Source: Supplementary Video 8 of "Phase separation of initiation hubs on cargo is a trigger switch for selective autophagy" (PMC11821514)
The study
The authors use budding yeast and human cells to ask how autophagy factors assemble on cargo selected for degradation, and how the strength of receptor-cargo binding affects this. In yeast, one cargo is the Ape1 protein complex; its receptor is Atg19, which recruits the scaffold protein Atg11.

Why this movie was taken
It is one of twelve similar time-lapse examples (Videos 1-12) of Atg11 at an Ape1 complex in living, growing yeast. Cells express GFP-Atg11 (green), BFP-tagged Ape1 and extra untagged Ape1 induced with 50 µM copper sulfate, which enlarges the complex. Only the green channel appears in the frames shown; the cargo and cell outline are not marked. It is a single panel, a very small crop (20 by 20 pixels). The methods give 20 s between frames for such time-lapses; the file repeats frames (about 37 distinct of 133). No clock or scale bar is visible. Some cells in this set also carry Vac8-mCherry (vacuole membrane protein); whether this one does is unsure.

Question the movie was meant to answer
How is Atg11 signal arranged at the cargo, and does its arrangement change or stay the same over time?

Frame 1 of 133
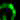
In growing yeast, the Cvt pathway carries the enzyme precursor Ape1 to the vacuole. Ape1 dodecamers gather into a condensate, Atg19 coats it by binding the Ape1 propeptide, and Atg11 docks onto Atg19. From other work, Atg11 then brings in Atg9 vesicles and stimulates the Atg1 kinase (PMC6687201), so the place where Atg11 collects can decide where the enclosing membrane starts. Extra Ape1 enlarges the cargo here, spreading its surface enough for light microscopy to show whether Atg11 coats it evenly or gathers in patches, and whether that pattern lasts. If receptors can move over the cargo, scaffold and receptor could cluster together; tightly held receptors should favour a more fixed, even coat.

At the start, Atg11 is already assembled, and unevenly. GFP-Atg11 forms a curved band around a dark interior, as expected if it sits on the cargo surface and is kept out of the Ape1 core. It is densest in one stretch of the curve, with a second, weaker concentration beside it and dimmer signal along the flanks. A wider view of this same complex (Supplementary Video 7) shows that the band is part of a ring, and that both concentrations lie where the ring touches the vacuole, marked there by what is probably Vac8-mCherry. The dense patch abuts one vacuole lobe; the weaker one faces the brightest Vac8, between two lobes. Because Vac8 binds Atg11 (PMC8664900), this contact may favour the dense stretch as an initiation site, though no membrane-building factor is imaged. The two concentrations may be one continuous patch, and the faint outlying streaks are not safely interpretable.

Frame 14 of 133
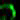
Atg11 keeps its uneven arrangement on the cargo for about a minute, the time estimated from the 20 s interval. The dense stretch neither disperses nor spreads into an even coat, so the scaffold is probably being held or replenished there, by Atg19 beneath it and perhaps by Atg11 self-association.

Within that pattern, the weaker concentration beside it gains signal and extends farther along the curve, away from the main patch, while the curve's outer edge stays put. This could be Atg11-Atg19 assemblies sliding over the surface or new Atg11 docking. The main patch's peak also shifts slightly the same way, so the Ape1 complex may simply be turning, and a shift of about a pixel cannot separate these. Signal joins the two concentrations, clearly so midway through the interval, which favours one continuous, uneven domain over two separate sites. The flanks' dim signal only flickers.

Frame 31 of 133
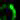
Atg11 keeps its dense stretch on the Ape1 complex for roughly another 80 s, but the weaker concentration beside it is less fixed. Its earlier gain does not last: it loses intensity, and over successive time points its peak moves back along the curve toward the main patch. The main patch's own peak shifts slightly in the same direction along the curve. Because both reverse their earlier movement together, slight rocking of the complex now seems a better explanation than steady outward growth of the Atg11 domain. The weaker peak appears to move farther, though, so some local rearrangement or exchange of Atg11 on Atg19 remains possible.

Atg11 still links the two concentrations, supporting one uneven domain. Dim signal also strengthens farther along the curve, beyond the weaker peak, while the opposite flank becomes patchier. This could be Atg11 spreading or docking there, or a turning complex bringing different surface into focus; without the cargo signal, these cannot be separated.

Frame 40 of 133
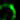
Atg11 keeps its main domain on the Ape1 complex for roughly another 40 s, while its distribution alongside that domain changes. The weaker concentration first separates slightly, its peak moving away along the curve as the signal bridging it to the main patch dims. It then fades to a shoulder while the main patch lengthens toward it. Rigid rocking alone does not easily explain this change in spacing and relative intensity, so I would now give more weight to local exchange or sliding of Atg11-Atg19, though tilt through the focal plane could also contribute.

On the opposite flank, patchy signal joins into a dim, nearly continuous arc that persists across two time points. Sparse Atg11 therefore probably occupies more of the cargo surface, with one stretch strongly enriched. New docking could have filled this flank, or turning could have brought already coated surface into focus. The dark interior persists, consistent with Atg11 remaining outside the Ape1 core.

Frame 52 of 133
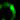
Atg11 keeps its single enriched domain on the Ape1 complex for roughly another minute, so the asymmetry has now lasted about four minutes. Individual GFP-Atg11 molecules may still exchange, but Atg19 binding, possibly with Atg11 self-association, appears to keep the dense stretch supplied. It neither breaks up nor spreads into an even coat.

The main patch's peak settles about a pixel toward the weaker shoulder. That shoulder stays in place, then dims in the last step along with the sparse signal beyond it. On the opposite flank, the nearest dim segment strengthens toward the main patch. A slight turn could explain the patch and flank shifts, but not readily a shoulder that fades in place, so local Atg11 loss or tilt out of focus may add to it.

The opposite flank's arc breaks up and partly rejoins, so its earlier filling was probably fluctuation in sparse signal rather than lasting new docking.

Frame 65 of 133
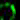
Atg11 keeps its enriched domain on the Ape1 complex for about another minute, so the asymmetry has now lasted five minutes. The weaker shoulder, which had dimmed, regains signal midway through the interval and merges with the lengthening main patch. Its earlier fading was therefore a reversible fluctuation, not lasting loss of Atg11. The sparse signal beyond it also strengthens and stays visible across several time points. Renewed Atg11 docking onto Atg19 could explain this, as could tilting of this side back into focus.

In the last step, the main patch narrows and its inner side dims, moving its peak outward by about a pixel. In the wider view of this complex, most Atg11 features around the ring also shift slightly in the direction of the shoulder, so the cargo has probably begun to turn. On the opposite flank, however, the nearest segment, briefly linked to the patch, tightens into a compact spot that does not follow, with a dim gap between them. A turn alone does not readily explain that gap. Atg11-Atg19 may be gathering locally into a small secondary cluster, but one time point cannot establish that.

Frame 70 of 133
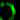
Atg11's enriched domain reaches farther toward the former shoulder over the next 20 s, while the possible secondary cluster on the opposite flank disperses. The compact spot dims into a faint band as the gap beside it fills from the main patch. I would therefore withdraw the idea of a stable second cluster for now: one brief gathering of sparse Atg11 is enough to explain it.

The wider view of this complex shows the slight turn continuing: Atg11 features on the contact side and around the far side of the ring shift together by a few degrees. A turn therefore contributes to the domain's advance and perhaps to the filled gap. It does not explain why the spot loses intensity, nor why a dim segment farther along this flank becomes more compact and roughly twice as bright at its peak. Local sliding of Atg11-Atg19 or exchange of Atg11 on Atg19 could do both, but focus changes and noise in such weak signal remain possible.

On the other side, Atg11 still runs from the main patch through the shoulder into dimmer signal beyond it. The visible stretch remains one durable, asymmetric domain with a sparse, changeable coat alongside, around a dark core.

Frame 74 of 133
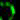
Atg11 keeps its dense domain on the Ape1 complex over roughly 20 s while its distribution around it shifts again. The main patch's peak moves a pixel or two along the curve into the former shoulder, which no longer stands apart, while the patch's opposite end dims. In the wider view of this complex, a separate Atg11 focus on the far side of the ring moves the same way, so the cargo is still turning slightly. The brightest Vac8 on the vacuole moves much less, so the turn brings the Atg11 domain toward it.

On the opposite flank, however, the faint nearest segment brightens back into a compact spot, leaving only dim signal between it and the patch. The spot does not follow the patch, so a simple turn does not readily explain it. I dismissed this cluster too firmly: its return suggests that Atg11 can gather repeatedly on this flank, probably by docking onto or sliding with Atg19, though focus changes could make a persistent cluster seem to come and go. Atg11 elsewhere stays sparse, and the core remains dark.

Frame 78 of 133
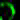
Atg11 becomes continuous again between the main domain and the nearby secondary cluster, in a single step of about 20 s. The compact spot fades where it stood, the dim gap fills, and the main patch now tapers into a band whose new weak peak lies nearer to it. Because the main peak and the patch's far end hardly move, a simple turn of the Ape1 complex does not explain this. Atg11-Atg19 may have slid toward the domain, or Atg11 may have left the spot while more docked in the gap; one step cannot separate these, and slight defocus could contribute.

The spot dissolved in much the same way once before, so I would now call this flank a changeable edge of the main domain rather than a fixed second site. Strong Atg11 signal also persists across the dark core, at the edge of view. The wider view of this complex shows it to be a separate focus on the same Ape1-sized ring, on the side away from the vacuole contact, so "single domain" applies only to the stretch seen here.

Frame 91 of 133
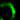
Atg11's dense domain now peaks in what was the weaker shoulder, after another minute and about seven minutes of asymmetry. In the wider view of this complex, that places it opposite the brightest Vac8 on the vacuole, so Atg11 is now densest at a Vac8-rich contact. Vac8 binding to Atg11, known from other work (PMC8664900), may help hold it there, along with Atg19.

The sparser coat thins unevenly. On the flank of the former secondary cluster, Atg11 first merges more fully with the domain, then dims back to a faint band without re-forming the spot, which supports a changeable edge there. Farther along, a compact segment fades into a dim, more continuous arc.

Beyond the shoulder, sparse Atg11 first brightens, then weakens sharply in the last step, just as the strong patch across the dark core also dims. The patch has not lost Atg11: in the wider view its whole signal is unchanged, and it slides partly out of this view as the ring outside the contact turns back by several degrees. The dense domain does not turn back with it, which suggests that the vacuole contact holds Atg11 while the rest of the coat moves.

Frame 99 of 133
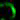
Atg11 keeps its dense domain on the Ape1 complex for roughly another 40 s while the domain's edge on the former cluster's flank sharpens, then softens. First Atg11 packs into a longer, more even stretch, and a dim gap cuts it off from the sparse arc. One step later the gap fills, that end of the domain dims and a continuous weak band returns, with no separate spot. Reversible exchange of Atg11 on Atg19, or short-range sliding, would fit an edge that fluctuates around a persistent core.

In the last step the domain and the signal beyond the shoulder also shift outward by about a pixel. The wider view of this complex shows the whole ring turning slightly, so some of the apparent redistribution is probably movement of the cargo.

Beyond the shoulder, sparse Atg11 recovers a little and then falls again. The focus across the dark core loses about a fifth of its whole signal in the first step and then holds, a real dimming this time rather than movement out of view, though loss of Atg11, defocus and bleaching cannot be told apart.

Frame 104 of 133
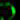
Atg11 gathers into a more compact, denser domain on the Ape1 complex in a single step of about 20 s, and the asymmetry has now lasted about eight minutes. The domain's middle broadens inward and brightens, while the weak band linking it to the former cluster's flank thins to a dim gap. Beyond that gap, sparse Atg11 again forms a compact segment. Atg11-Atg19 may have slid out of the gap in both directions, or Atg11 may have left there and docked in the domain. This is another reversal at a changeable edge, not new evidence for a fixed second site.

Beyond the shoulder, the weak signal shifts inward, undoing the outward shift of the step before. The wider view of this complex shows the ring turning a few degrees back, so the cargo rocked. The patch across the dark core looks brighter only because this movement brings more of it into view; its whole signal hardly changes. Rocking and sharper focus could contribute to the domain's apparent compaction, but a turn alone would not open the gap.

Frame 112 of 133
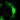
Atg11 spreads back from its dense domain into the gap it had just vacated, so the compaction of the last note was brief. In the first 20 s or so, the domain's end tapers into the gap while the compact segment beyond it dims. In the next step the weak band reaches farther along the curve and joins what remains of that segment. The main peak stays put or moves about a pixel the other way, so a simple turn of the Ape1 complex does not explain the filling. Outward sliding of Atg11-Atg19 or fresh Atg11 docking would, and the domain's slightly lower peak at the end fits either redistribution or defocus.

Beyond the shoulder, sparse Atg11 thins. The focus across the dark core seems to dim and recover here, but the wider view shows its whole signal rising modestly in both steps, so bleaching or a uniform loss of focus does not cover everything. After nearly nine minutes, Atg11 still shows a durable enriched domain with a reversible edge, not an even coat.

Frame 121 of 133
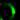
Atg11 repeats its cycle at the domain's changeable edge, while the dense domain itself persists on the Ape1 complex for roughly another 40 s, just over nine minutes in all. In the first step, sparse Atg11 on the former cluster's flank gathers into a brighter, more compact segment, with only dim signal linking it to the domain. In the next, that segment fades, the link fills and the domain lengthens toward it. This recurrence favours short-range sliding of Atg11-Atg19, or exchange of Atg11 on Atg19, around a better-held core, although noise and focus still contribute.

The domain also narrows, its peak shifting inward by up to a pixel as its outer side dims. In the wider view of this complex, the ring turns slightly one way and then back over these two steps, which could account for part of the lengthening. Beyond the former shoulder, Atg11 stays sparse, and the patch across the dark core weakens modestly. Nothing suggests conversion to an even coat, or dispersal as might follow completed delivery.

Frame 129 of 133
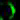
Atg11 extends along both sides of its dense domain at once, most of it in the last of two steps of about 20 s, after ten minutes of persistent asymmetry. At first the band on the former cluster's flank thins, while the domain reaches slightly farther toward the former shoulder. Then that band brightens markedly and ends in a broad, weaker segment, and a compact segment linked to the domain appears beyond the shoulder.

A turn of the Ape1 complex would not readily strengthen both flanks. Because the dense domain stays in place without obvious loss, new Atg11 docking on Atg19 seems somewhat likelier than outward sliding alone. Yet the band also shifts outward by about a pixel and the fainter signal farther along that arc fades, so flexing or a focus change could contribute. One time point cannot establish lasting growth. The core stays dark and the patch across it persists. Atg11 covers more of the rim next to the domain, but remains unevenly arranged.

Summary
In the Cvt pathway, Atg19 binds the condensed Ape1 cargo and recruits Atg11. From other work, Atg11 then brings in Atg9 vesicles and stimulates Atg1 (PMC6687201), and Vac8 anchors it at the vacuole (PMC8664900), so its location can set where the enclosing membrane starts.

Over about 10 minutes (31 time points, 20 s intervals), Atg11 stayed on a curved rim around a dark interior, presumably the Ape1 core. A wider view of the same complex (Supplementary Video 7) shows a ring pressed against the vacuole on the side where Atg11 is dense. Atg11 began as a dense patch with a weaker neighbour. From about 3 minutes (frame 40) the dense peak moved toward that neighbour, merged with it by about 5.7 minutes (frame 74), and by about 7 minutes (frame 91) lay opposite the brightest Vac8, where it roughly stayed. Sparse Atg11 on the flank away from the vacuole repeatedly gathered, faded and rejoined the domain, and became much dimmer overall.

Binding to Atg19, perhaps with Atg11 self-association and Vac8, probably holds or replenishes the domain. I saw no conversion to an even coat and no dispersal that might suggest delivery.

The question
Atg11 is arranged unevenly: one strongly enriched domain at the vacuole contact, sparser signal along the rest of the rim, and a separate focus across the dark core. The asymmetry lasts throughout (frames 1, 52, 74, 104 and 129) but the arrangement changes. The dense peak moves roughly 45 degrees along the rim (frames 40 to 91), and its edge on one flank separates (74, 104) or becomes continuous with it (129).

This crop answers partly, because much of the ring lies outside it. With the wider view, part of the movement is a turn: between about 4 and 6 minutes all Atg11 features shifted some 16 degrees together. The rest of the ring then turned back about 12 degrees and the dense domain did not, so Atg11 also redistributed relative to the remaining coat. Whether by sliding or exchange is not resolved.

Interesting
First, Atg11 became more concentrated at the contact. Signal on the flank away from the vacuole fell by about 60%, while the stretch facing the brightest Vac8 held or rose slightly. Confidence is moderate: bleaching and loss of the dimmest signal in display scaling exaggerate the fall, but uniform bleaching would not spare the Vac8 side. Repeating this without Vac8, with unscaled images, would test whether the vacuole captures Atg11.

Second, the domain's edge on one flank fluctuates within 20-40 s while its centre persists. Atg11 may be better held centrally and exchange or slide at the edge. Confidence is moderate to low, because the signal is weak. FRAP at centre and edge, with Atg19 imaged alongside, would test this.

Third, the focus across the dark core lies on the same ring, away from the vacuole; several of its apparent dimmings are movement in and out of this crop. It may be an early cluster of autophagy factors not yet at the vacuole. The authors' own commentary reports such clusters, with Atg8 only at vacuole-bound ones before autophagy is induced (PMC12674472). Its position is fairly sure, its function is not; 3D imaging with Ape1, Atg9 and Atg8 would decide.

